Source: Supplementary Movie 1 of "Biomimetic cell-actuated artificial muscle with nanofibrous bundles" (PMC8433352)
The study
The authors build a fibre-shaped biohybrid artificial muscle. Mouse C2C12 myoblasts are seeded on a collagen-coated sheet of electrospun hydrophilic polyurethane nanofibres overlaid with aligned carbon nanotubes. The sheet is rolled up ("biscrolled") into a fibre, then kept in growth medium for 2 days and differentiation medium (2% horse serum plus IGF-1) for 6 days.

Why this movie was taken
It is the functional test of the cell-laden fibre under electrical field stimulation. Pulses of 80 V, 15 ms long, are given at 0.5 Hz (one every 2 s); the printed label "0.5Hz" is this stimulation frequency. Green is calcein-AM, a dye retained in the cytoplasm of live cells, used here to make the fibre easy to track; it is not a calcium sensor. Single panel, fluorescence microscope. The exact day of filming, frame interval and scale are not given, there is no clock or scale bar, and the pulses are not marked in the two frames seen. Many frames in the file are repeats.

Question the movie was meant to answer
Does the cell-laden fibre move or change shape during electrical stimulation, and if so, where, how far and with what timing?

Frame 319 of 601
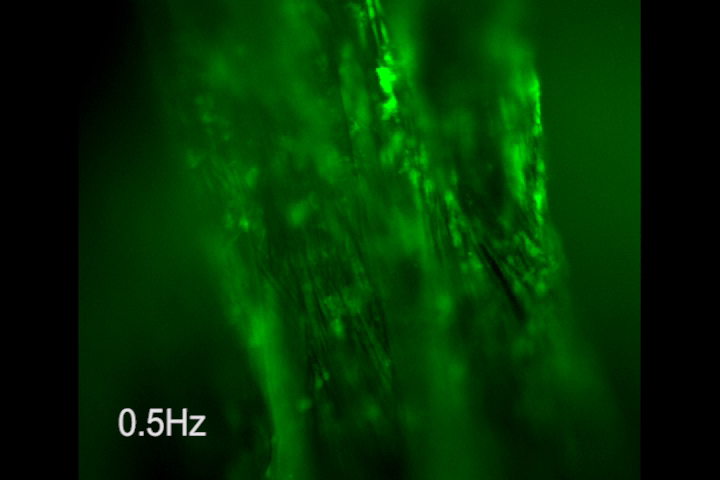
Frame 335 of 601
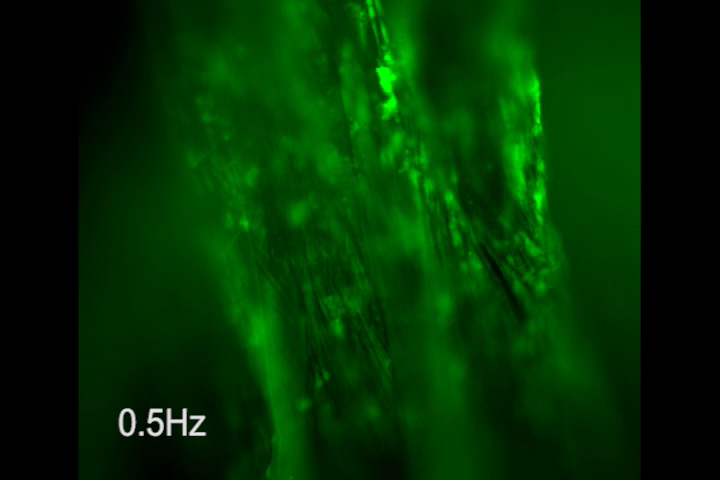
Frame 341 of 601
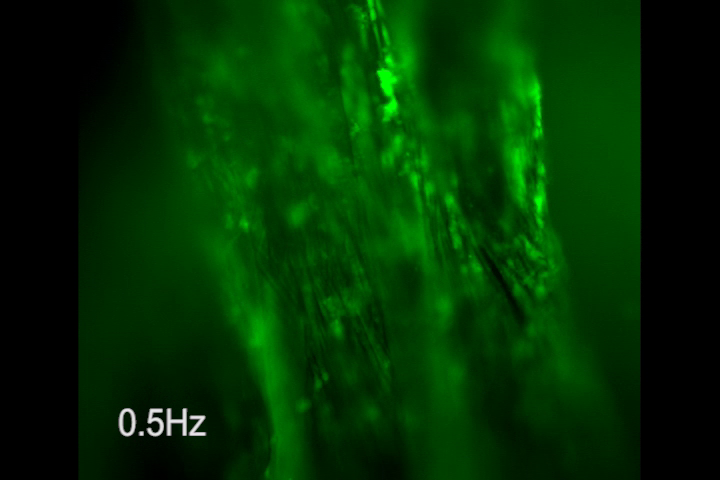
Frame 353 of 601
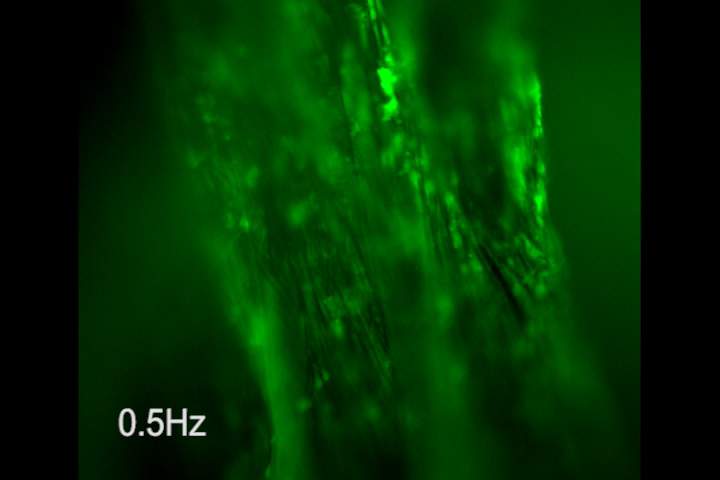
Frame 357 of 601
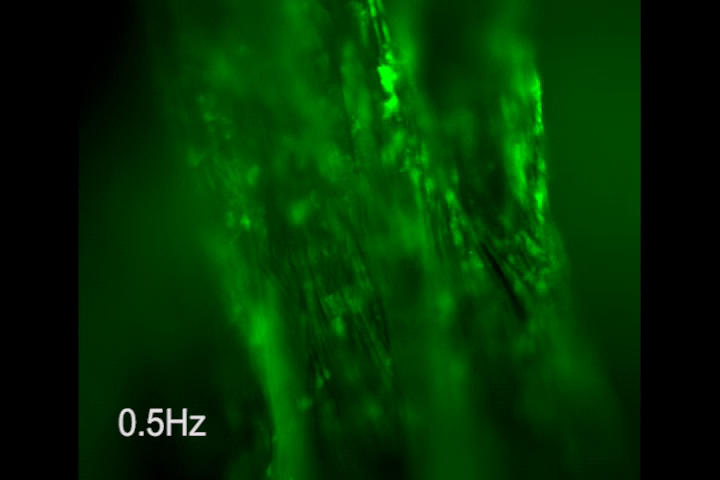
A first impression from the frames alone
Delayed step up the fibre about 20 frames after some jumps, weakening or absent later. Seen: after jumps 2 (275-281) and 3 (351-359) the ridge and edge hold still, then step up the fibre, opposite to the jump, about 20 frames after onset. Near 437 the step is weak, and I saw no separate one after jump 5. A flat hold followed by a step is not the smooth decay expected of one muscle twitch. Inference: the roll sticks and then slips under elastic recoil, a slower or later-activated group of cells relaxes, or a delayed physical effect of the pulse (bubble release, heating, bath flow) acts. The similar delay in two cycles is the odd part, because random slipping should vary more. The background does not explain a two-phase response.

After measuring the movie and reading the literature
Muscle fibre shifts again after some electric pulses
After two of six jumps of one lab-grown muscle fibre, presumably set off by electric pulses, the fibre lingered for a fraction of a second and then slid about 2.5-4 pixels up, past where it had started; the cause is untested, and the delay and size were not the same after every jump.

The deciding tests, a cell-free fibre, a contraction blocker and a marked pulse, do not exist for this movie. The mechanism is therefore untested; the movement itself is real.

Tracking seven regions of one fibre, I found six jumps 80-82 file frames apart, mainly down the fibre. Large late steps follow 2 of 6. After jump 2 the fibre wandered by about a pixel, then moved 2.3 px up at 275-281. After jump 3 it stayed still at 341-347, then moved 3.6 px up between 349 and 357 (ridge/edge/strand mean). Quiet-phase fluctuation is 0.08 px and the label is fixed. In cycle 3 the free edge moves 4.1 px and the left flank 2.4 px, so this is not a camera shift; the cycle 2 step is nearly rigid.

The common delay is weak evidence. Centres are +21.6, +17.5 and about +17 frames in cycles 2-4, but the cycle 4 step is only 0.6 px. Cycle 5 has finished by +8, cycle 6 has a 0.65 px step near +11, and cycle 1 a shoulder near +7. Fresh content arrives only about every six file frames, so the cycle 3 hold spans about two source frames.

The end points are more telling. Both large steps pass the old rest and persist until the next jump, and rest moves by 2.2-4.3 px in 6 of 6 cycles. Simple relaxation would restore the baseline. I therefore favour a loosely held roll that is kicked and re-seats, sometimes late. Against random settling, the last four rests alternate between two places about 3 px apart, agreeing within 0.24 and 0.74 px. Two preferred seats would do this, but so might an alternating drive.

A direct effect of the 80 V pulse also stays open. The background changes beyond its quiet range during step 3 (right -1.5, left +1.9 grey levels), though fibre motion could cause that; it does not change at step 2. A larger change at 481-491 comes between jumps, before the cycle that lacks a late step.

The paper reports reversible contraction and one displacement, with no time course. Fig. 5 shows two states, with 'contraction' up the fibre, opposite to the brief jump. Fig. S4, the device, could not be viewed. The nearest paper opened, from the same laboratory, notes a slightly unstable single-myotube baseline but a stable hybrid sheet. What remains new is a small mechanical irregularity in one fibre.

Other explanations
1. Muscle relaxation or a late cell group, perhaps out of view (about 20%). For: about 0.4-0.5 s after onset (if 81 frames = 2 s) is plausible for relaxation (inference); clustering in cycles 2-4. Against: steps overshoot and persist; none in cycle 5; no local shortening resolved.
2. Direct physical effect of the 80 V pulse: bubbles, bath flow, conductive-fibre actuation (about 30%). For: no cell-free control in the paper; alternating rests; during step 3 (349-357) the background changes beyond its quiet range, right -1.5 (null -0.57 to +2.17) and left +1.9 (null -0.83 to +0.36), though fibre motion could itself cause this; between pulses at 481-491 right rises 14.8 and left falls 4.8 grey levels (seen). Against: no background change at step 2 (+0.21, -0.02) or cycle 4's small step (-0.50, -0.15); the large event precedes cycle 5, which lacks a late step; no bubble seen.
3. Edit, dropped frame, stage or focus artefact (about 5%). For: mixed and repeated frames. Against: even 80-82-frame intervals, fixed label, differential motion and rotation, positions lasting dozens of frames.

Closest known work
Nearest opened: PMC4879622 (passages), same laboratory, C2C12 on PEDOT/MWCNT sheet, 60-80 V, 10 ms pulses. Same: pulsed CNT-C2C12 actuator; single-myotube contraction baseline 'slightly unstable'. Differs: its hybrid sheet's baseline is reported stable; no pause-and-step in the passages read; its figures were not seen. Left as new: only that this one fibre changes rest position after each of six jumps and sometimes completes the shift late. PMC9133293 (passages): muscle bundle on an electrode that itself bends at sub-volt drive; different material. PMC13394671 (opened by word search): no match for bubble, electrolysis, heat, relax. PMC9414362 (opening only): electrolysis bubbles in pulsed fields; a lead. PMC3534077 (opening only): pulse-driven C2C12 contraction. Searches for two-phase twitch or stick-slip biohybrids returned no matching title or opening; the search is shallow.

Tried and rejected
Noise: both large steps are over 20 times the quiet-phase SD. Blending as sole cause: combed frames mix two real, persisting positions. Camera or stage shift: differential motion and rotation. Elastic return to baseline: both large steps pass the former rest. Fixed delay: not upheld over six cycles. Smooth single decay: poor in cycles 2 and 3, but nearly adequate (rms about 0.10 px) in cycles 1, 4 and 5. My own random-settling version: weakened by the alternating rests. My earlier statement that the background barely changes at step 3: corrected by a check. Calcein brightness is not a calcium readout. Micrometres not used, as only Fig. 5 carries a bar.

